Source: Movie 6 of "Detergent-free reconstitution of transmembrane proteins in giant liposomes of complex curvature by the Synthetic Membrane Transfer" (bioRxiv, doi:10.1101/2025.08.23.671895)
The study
The authors work cell-free. Purified transmembrane proteins held in styrene-maleic acid (SMA) polymer particles are included in the inner solution while GUVs are made by inverted emulsion. The vesicles can also be reshaped with DNA nanostars added outside. One protein tested is Drosophila Mic10b, a hairpin protein of the mitochondrial MICOS complex, purified as a split-GFP fusion.

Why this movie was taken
It follows a membrane tube found in the Mic10 preparations, to look at the protein on a membrane that is not a simple sphere. Single-panel epifluorescence time lapse after an opening text card. Green is GFP fluorescence from Mic10; no lipid or brightfield channel is shown, so membrane without Mic10 would not be seen. Frame rate 1/3 frame per second (one image every 3 s); file frames may be repeats. No clock or scale bar is visible in the frames supplied; the tube is stated to be about 30 µm long. Whether nanostars were added in this recording is not stated.

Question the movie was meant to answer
How is the Mic10 signal distributed on the tube, and does it change over time?

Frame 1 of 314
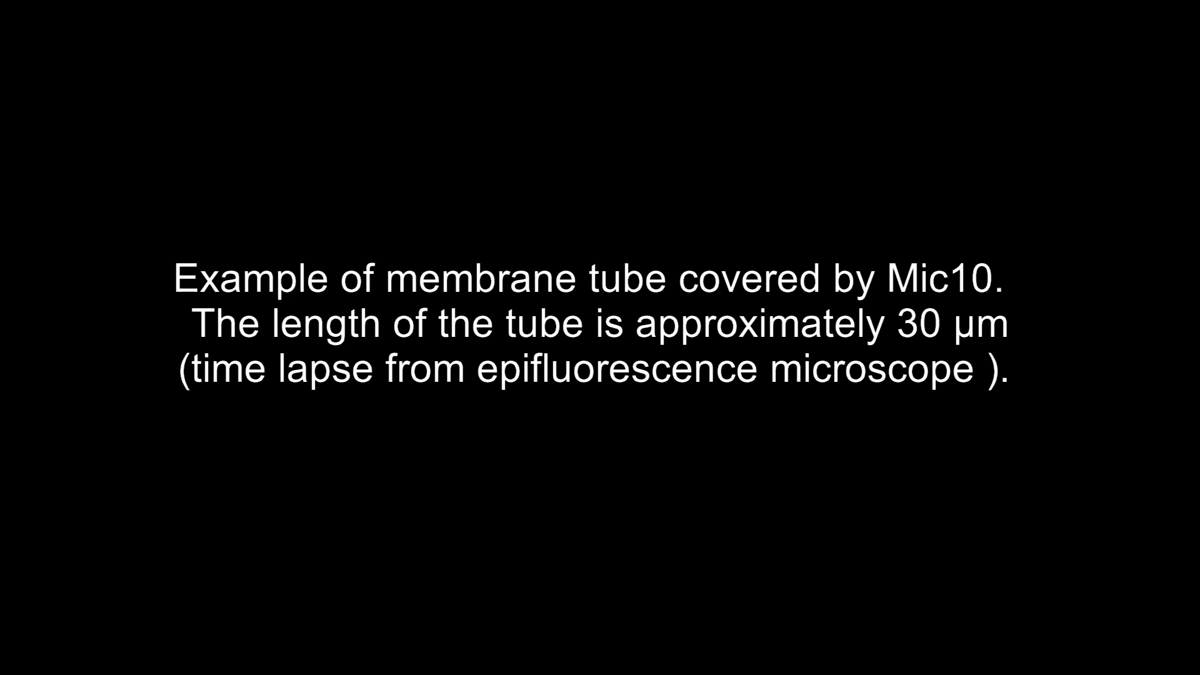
Mic10 is a small hairpin protein of the mitochondrial inner membrane, where the MICOS complex holds crista junctions open. In other work, its two transmembrane segments and glycine-rich motifs let it oligomerise, and these oligomers are thought to bend membrane, stabilising the narrow necks between cristae and the inner boundary membrane. Here Drosophila Mic10b is isolated from its MICOS partners, cardiolipin-rich cristae and the rest of the mitochondrion: purified as a split-GFP fusion, carried in SMA polymer particles and delivered into vesicle membranes as they form. A lipid tube is a useful test surface because it is strongly curved around its axis, unlike a giant vesicle. If Mic10 moves freely as single molecules or small oligomers, GFP should spread along the tube; if it assembles or sorts by curvature, it could gather in patches, at ends or at necks. GFP reports only Mic10, so bare membrane would be invisible, and a coated tube alone would not prove that Mic10 made it.

No membrane is visible yet. The opening card states that the tube is about 30 µm long and "covered by Mic10", which is the authors' description; the distribution and its stability remain to be judged from the frames that follow.

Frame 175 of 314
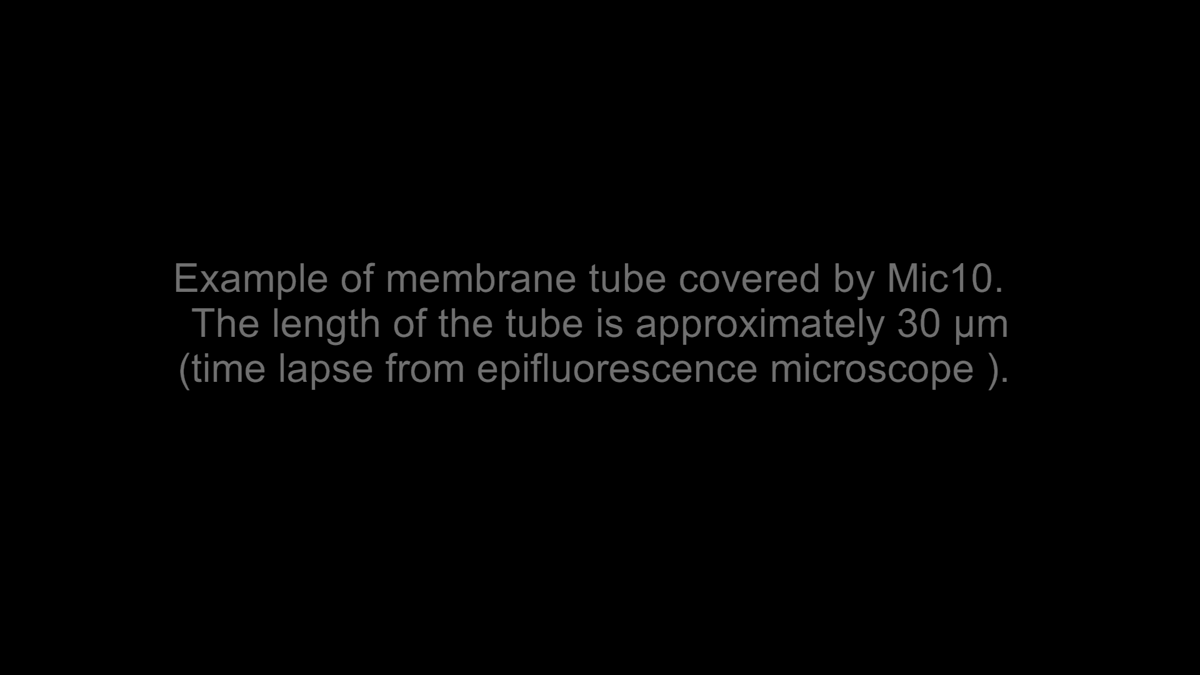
Neither Mic10 nor the tube has appeared yet: only the opening card is present, and its fading says nothing about GFP or the protein. The recording of the tube can therefore fill at most the remaining 139 or so file frames. The file holds each 3 s image for six frames, so that is at most about 23 images, little more than one minute of real time.

That window helps set expectations. In other work, membrane proteins in fluid giant vesicles diffuse at about 4 to 5 µm² per second (PMC5579168), so a single mobile Mic10 hairpin could wander several micrometres along the tube between images and explore much of its 30 µm within the minute, though crowding or strong curvature would probably slow it. A bright patch of Mic10 that stays put over many images would thus suggest slow oligomers, trapping by local curvature, or simply more membrane folded there. An even signal would fit mobile protein, but could not by itself prove mobility.

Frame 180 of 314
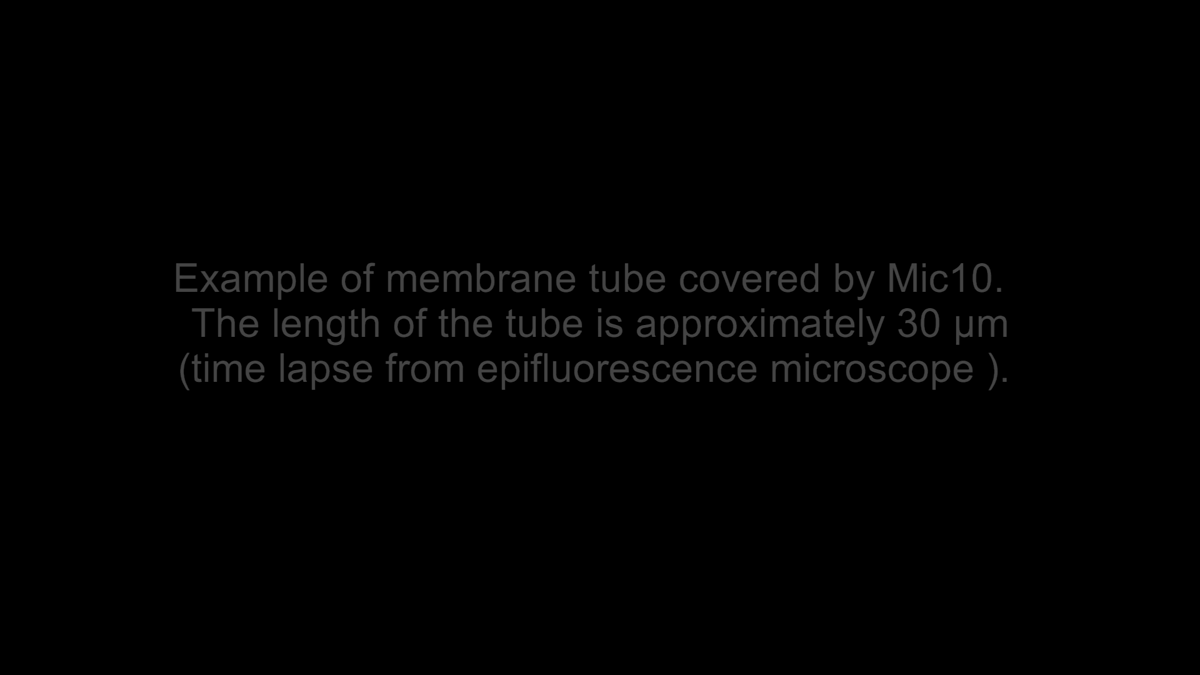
Mic10 and its tube are still out of view: the title card only fades further, so these frames say nothing about where the protein sits or whether it moves.

When the tube appears, its shape will be worth reading alongside the GFP. A thin tube of fluid lipid with little tension should bend and wave under thermal motion, whereas a dense scaffold of Mic10 oligomers, several membrane layers, or tension from anchored ends would probably keep it straighter. Stiffness alone would therefore not identify a Mic10 coat.

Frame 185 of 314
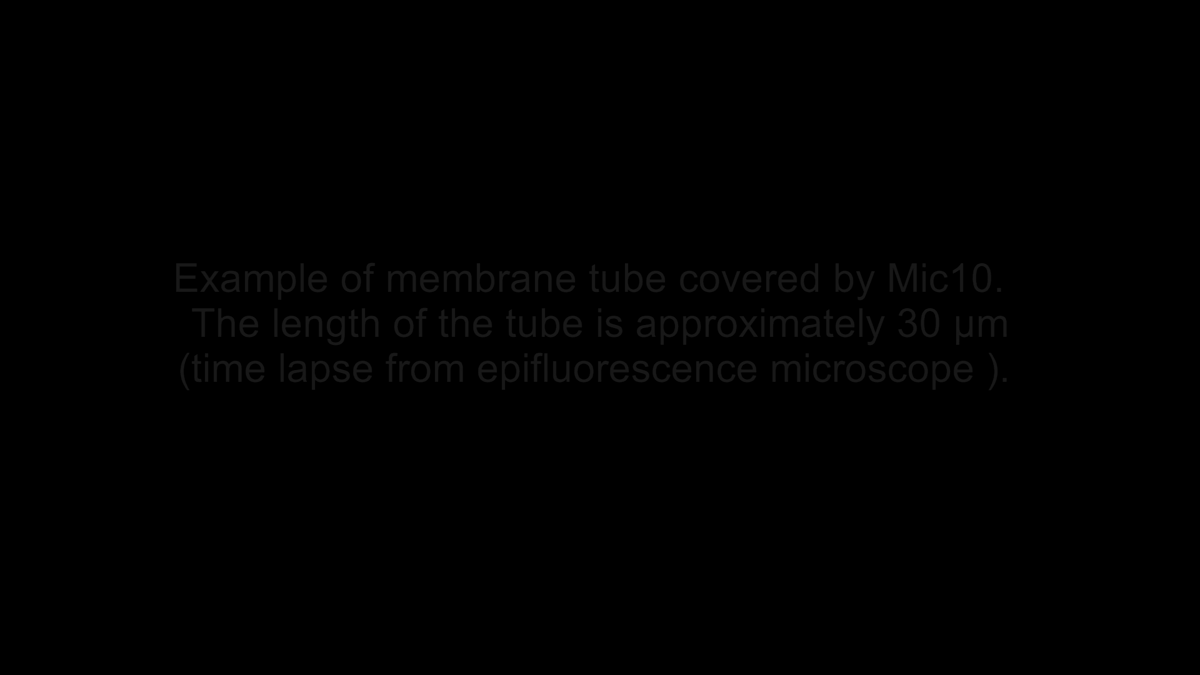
Mic10 and its tube have still not come into view. Only the nearly vanished title card is present, so nothing can yet be said about the protein's distribution or movement. If the tube is also faded in, its first brightening should not be read as Mic10 arriving on the membrane.

One more caution applies once GFP appears. The signal will show where the split-GFP fusion is, but not whether its hairpin spans the bilayer. Mic10 still held in SMA particles that stick to the tube could probably look much the same as Mic10 inserted in it, and epifluorescence cannot resolve the two. Lasting coverage along the tube would fit insertion without proving it.

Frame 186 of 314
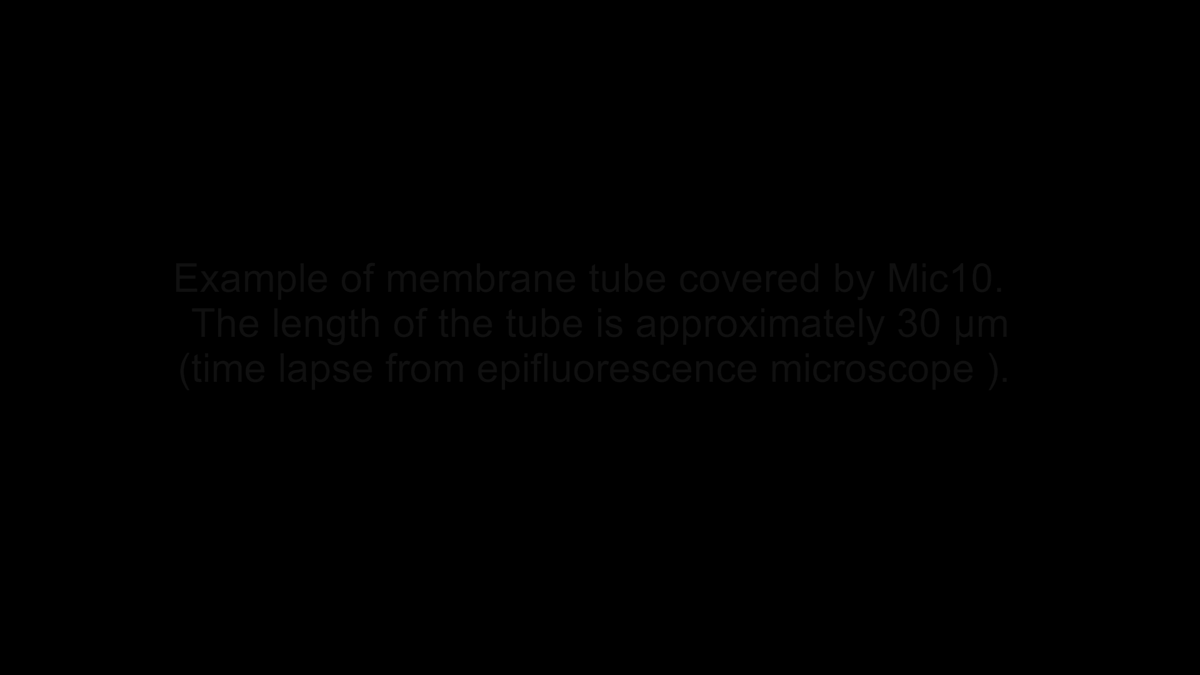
Mic10 and the tube remain unseen. Only the title card has dimmed a little further, and even the dark area around it shows no GFP, so the protein's distribution and movement are still open. At most 128 file frames are left for the tube. With each 3 s image held for six of them, that leaves room for only about 21 images, roughly one minute.

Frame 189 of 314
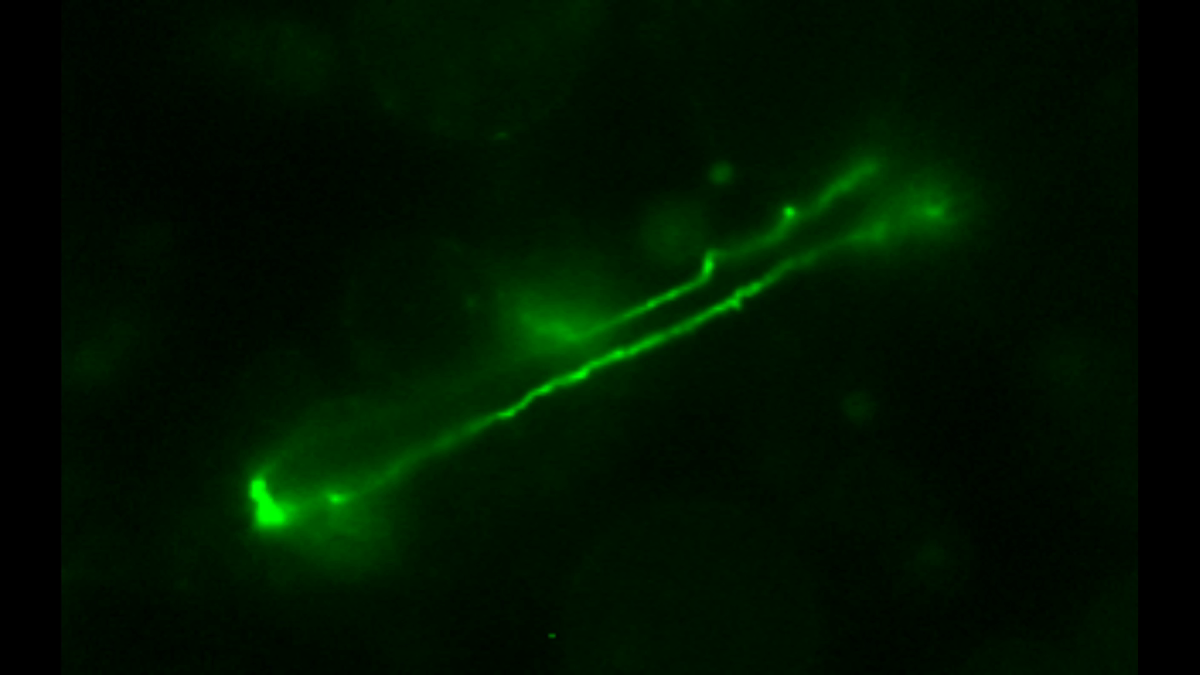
Mic10 now comes into view along an elongated structure. Its appearance is the start of the recording, not protein arriving on the membrane. The GFP traces two nearly parallel, kinked strands, about 1.5 to 2 µm apart if the whole is 30 µm long. The longer strand runs from a very bright end mass to a blurred patch at the far end. The shorter one starts at a blurred patch part-way along, with a fainter stretch leading back toward the mass. In-focus stretches are about 0.4 µm wide, near the limit of light microscopy, so the true diameter could be much smaller.

The gap between the strands is almost as dark as the surroundings. A single wide tube coated all round should glow across its middle, as coated vesicles do, so this favours two thin tubes or one folded tube. Without a lipid signal, bundled Mic10 filaments on or beside membrane are another possibility: in other work, purified Drosophila Mic10b polymerises into filaments on its own (PMC10803214).

Mic10 coverage is long but uneven. Small bright spots and the end mass could be clusters, folded membrane or stuck SMA particles, while dimmer, blurred stretches probably lie partly out of focus. Faint rounded outlines nearby are probably vesicles with much less GFP. One image cannot show whether the protein moves.

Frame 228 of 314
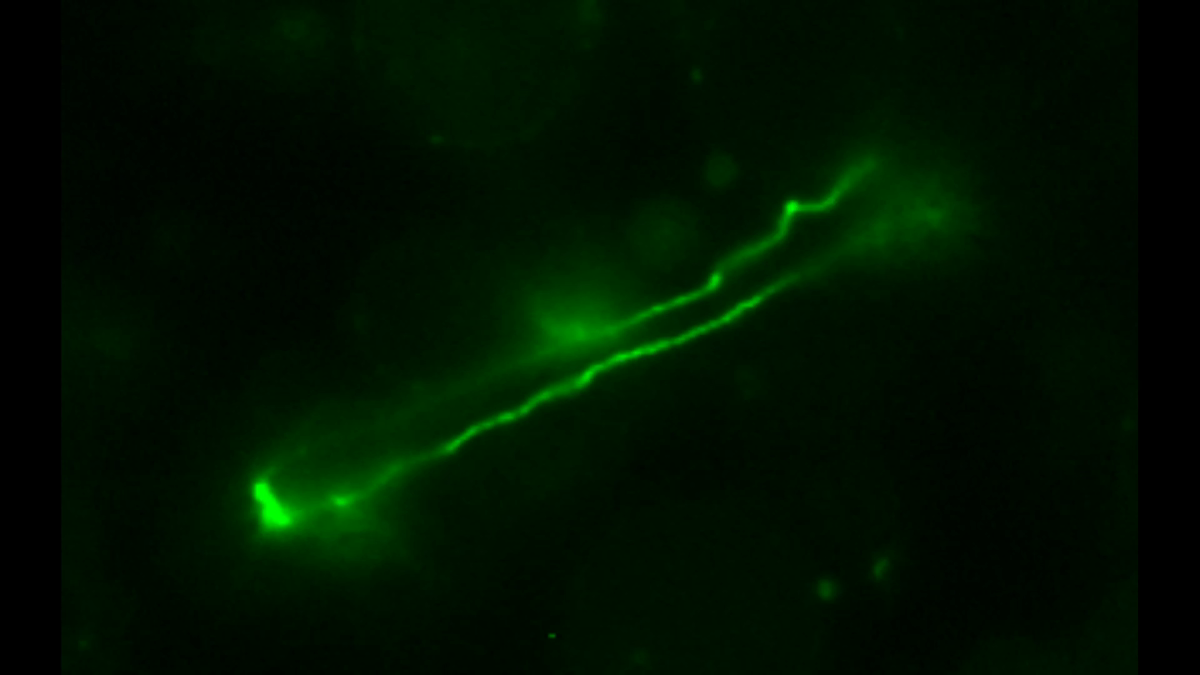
The Mic10-bearing structure behaves as a flexible, fluctuating one whose protein pattern stays in place. Over this interval, about 18 s and seven separate images, both strands keep changing shape by a few tenths of a micrometre up to nearly a micrometre. Kinks sharpen and relax without net growth or shortening, as expected for thermal bending of slack membrane. This argues against a rigid Mic10 coat along the strands, though not against local oligomers or flexible filaments.

Mic10 remains continuous along the in-focus stretches. Two bright spots on the shorter strand persist at nearly the same places along it while the strand between and beside them re-bends, and brighter and dimmer sites along the longer strand also keep their order and position. They are probably lasting clusters, folded membrane or anchoring points; GFP alone cannot show whether molecules exchange through them. By contrast, a small Mic10 spot slides about half a micrometre per image along the rim of a faint neighbouring vesicle, so protein in this preparation can move on this timescale. The bright end mass stays put, while the blurred patch at the start of the shorter strand brightens, sharpens and fades, probably through focus.

The strands bend only partly together across the dark gap, which fits two thin tubes, or one folded tube, sharing some drift or attachment.

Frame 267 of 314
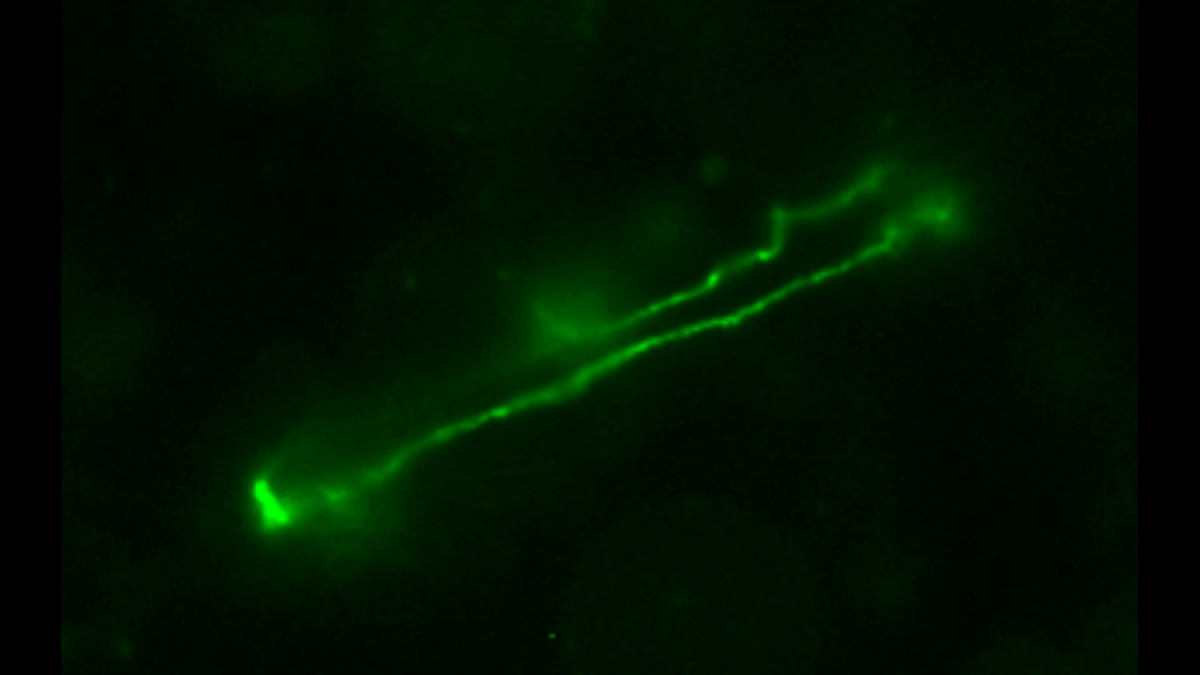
Mic10 keeps its broad coverage while the structure beneath it goes on bending, with no lasting spread or retreat over these seven new images, about 20 s. GFP dims by a few percent across tube, vesicles and background alike, which fits photobleaching rather than protein leaving the tube. The middle of the longer strand drifts to about 1 µm or slightly less from the shorter one, then moves away again without visibly joining it. It also blurs into a band about 1 µm wide before narrowing again, probably by bending through focus.

The two persistent spots on the shorter strand act like hinges: each scatters by only a few tenths of a micrometre while the segment between them straightens, bends and kinks sharply. Attachment to something nearby, or a stiff Mic10-rich fold or filament bundle, could cause this; GFP cannot tell which. That segment also dims twice and returns, most likely by leaving focus rather than breaking or losing protein. The outer hinge fades in the last two images, probably for the same reason, while the inner one stays sharp. A further spot at the latest kink may be only temporarily overlapping membrane.

The longer strand's far end sharpens, showing Mic10 running on into the terminal patch, so its earlier dimness there was probably mostly defocus.

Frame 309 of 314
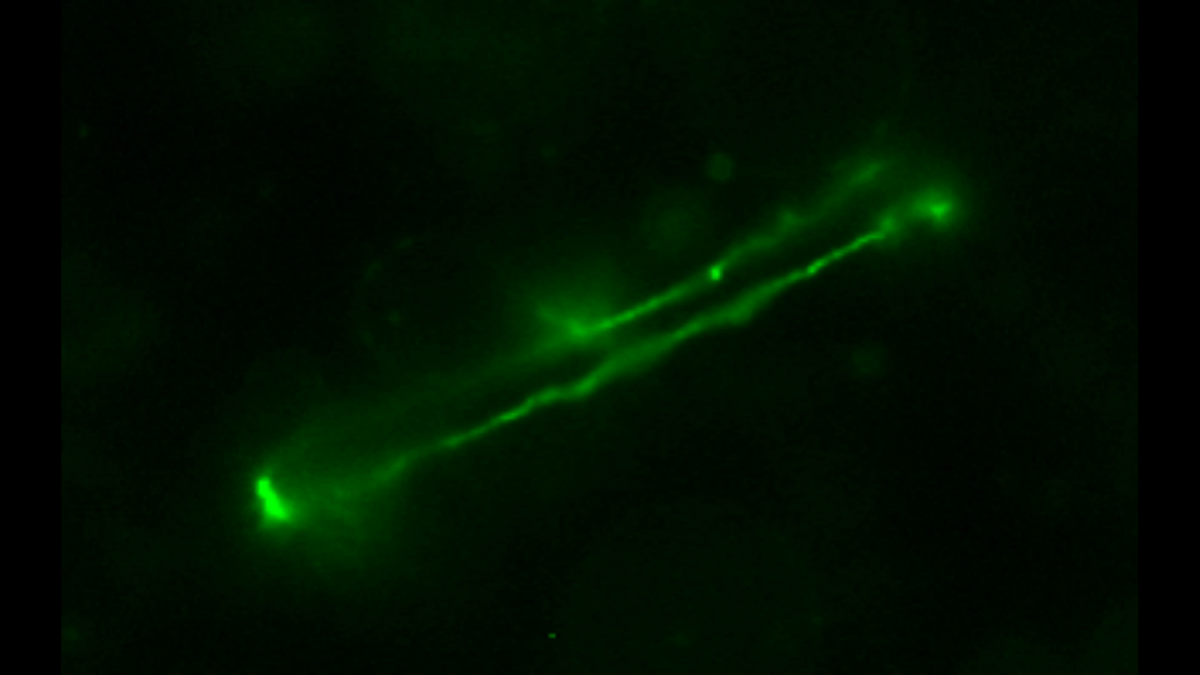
The Mic10-bearing structure keeps fluctuating around the same layout, and its protein pattern does not rearrange. Over these seven images, about 20 s, the shorter strand's segment between its two hinge spots straightens, sags, kinks and straightens again before it blurs. The inner hinge stays bright and moves by at most about half a micrometre. The outer one is dim at first, sharpens again, then blurs in the last two images. Such persistence fits a lasting Mic10 cluster, fold or attachment, rather than a chance crossing of membrane.

The outer part of the shorter strand nearly vanishes, then partly returns, and the middle of the longer strand sharpens, broadens to about 1 µm, sharpens and broadens again. Bending out of focus probably explains both better than Mic10 loss or real swelling of the tube. A small spot on the longer strand opposite the inner hinge is clear in three successive images, at a place where the strand also kinked earlier. It may be a recurring bend.

Mic10 therefore covers the structure broadly but unevenly. Its brighter sites along the longer strand keep their positions to within about 0.3 µm over the minute recorded, even as GFP dims by about 15% across tube and surroundings together, as in photobleaching. Clusters are thus not wandering freely there. Whether individual molecules exchange within that fixed pattern would need photobleaching or single-molecule tracking.

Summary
Mic10 is a mitochondrial hairpin protein whose oligomers, in other work, are thought to bend membrane at crista junctions. Here, without its MICOS partners, it marks a structure about 30 µm long. Only the title card is present until about frame 187. From frame 189 to the end there are 21 separate images, each repeated six times in the file, so the recording covers about one minute. Mic10 outlines two roughly parallel strands, 1 to 3 µm apart, and a very bright mass at one end. The gap between the strands stays dark, unlike the filled face of a coated vesicle, so these are probably two thin tubes or one folded tube rather than walls of one evenly coated wide tube.

The strands bend by a few tenths of a micrometre up to about one micrometre, as expected for slack, flexible membrane jostled by thermal motion, and show no net growth, retraction or lasting break. Two bright spots on the shorter strand act as hinges. The inner one is sharp throughout; the outer one fades and returns between about frames 261 and 297, then blurs by the end. Mic10 coverage persists while the structure beneath it moves.

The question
Mic10 is distributed broadly but unevenly: near-continuous along in-focus strands, with bright spots and a dominant end mass. The pattern does not rearrange. Brighter sites on the longer strand stay within about 0.3 µm of their positions over most of the minute. Local brightness varies, probably mostly because the strands bend through focus. GFP also falls by about 15%, but in tube and surroundings alike, as expected for photobleaching.

The movie answers the question partly. It clearly shows long, lasting and fixed Mic10 signal on a flexible structure. It cannot show whether coverage is complete, since bare membrane is invisible, or whether bright sites hold more protein per area or just more membrane. A fixed pattern is also compatible with molecules exchanging through it. Nor does it show that Mic10 made the tube or spans its bilayer.

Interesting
First, Mic10 is patterned but not wandering. On the longer strand the bright and dim sites still match 45 s apart, whereas in the companion nanotube movie Mic10 clusters shift along the tube and the pattern is lost within about 20 s. Small Mic10 spots also move on rims of vesicles beside this tube. Dense, linked oligomers, filament bundles or folds could hold the pattern here. The fixed pattern is fairly certain, its cause is not. Photobleaching a short stretch would separate exchange from immobility.

Second, in-focus strands look roughly ten times brighter above background than the faces of nearby vesicles. Mic10 may be densely packed there: purified Drosophila Mic10b forms filaments in vitro, and when overproduced its filaments reshape crista membranes, some into tubes (PMC10803214). Focus, folded membrane and uneven loading could contribute, so confidence in curvature preference is low. Confocal GFP-to-lipid ratios on tubes of measured radius, with a non-oligomerising glycine mutant as control, and cryo-electron microscopy to look for filaments, would test it.

Third, the longer strand, and more faintly the shorter, lead toward the end mass, which keeps its place and shape to within about 0.2 µm. It could be collapsed membrane or protein aggregate that anchors a folded tube. The inner hinge spot, scattering by about a quarter of a micrometre, may be a second anchor. Confidence is moderate for anchoring, low for composition; the mass is saturated on display, so its amount of Mic10 cannot be compared. Three-dimensional lipid imaging and gentle flow could test continuity and attachment.

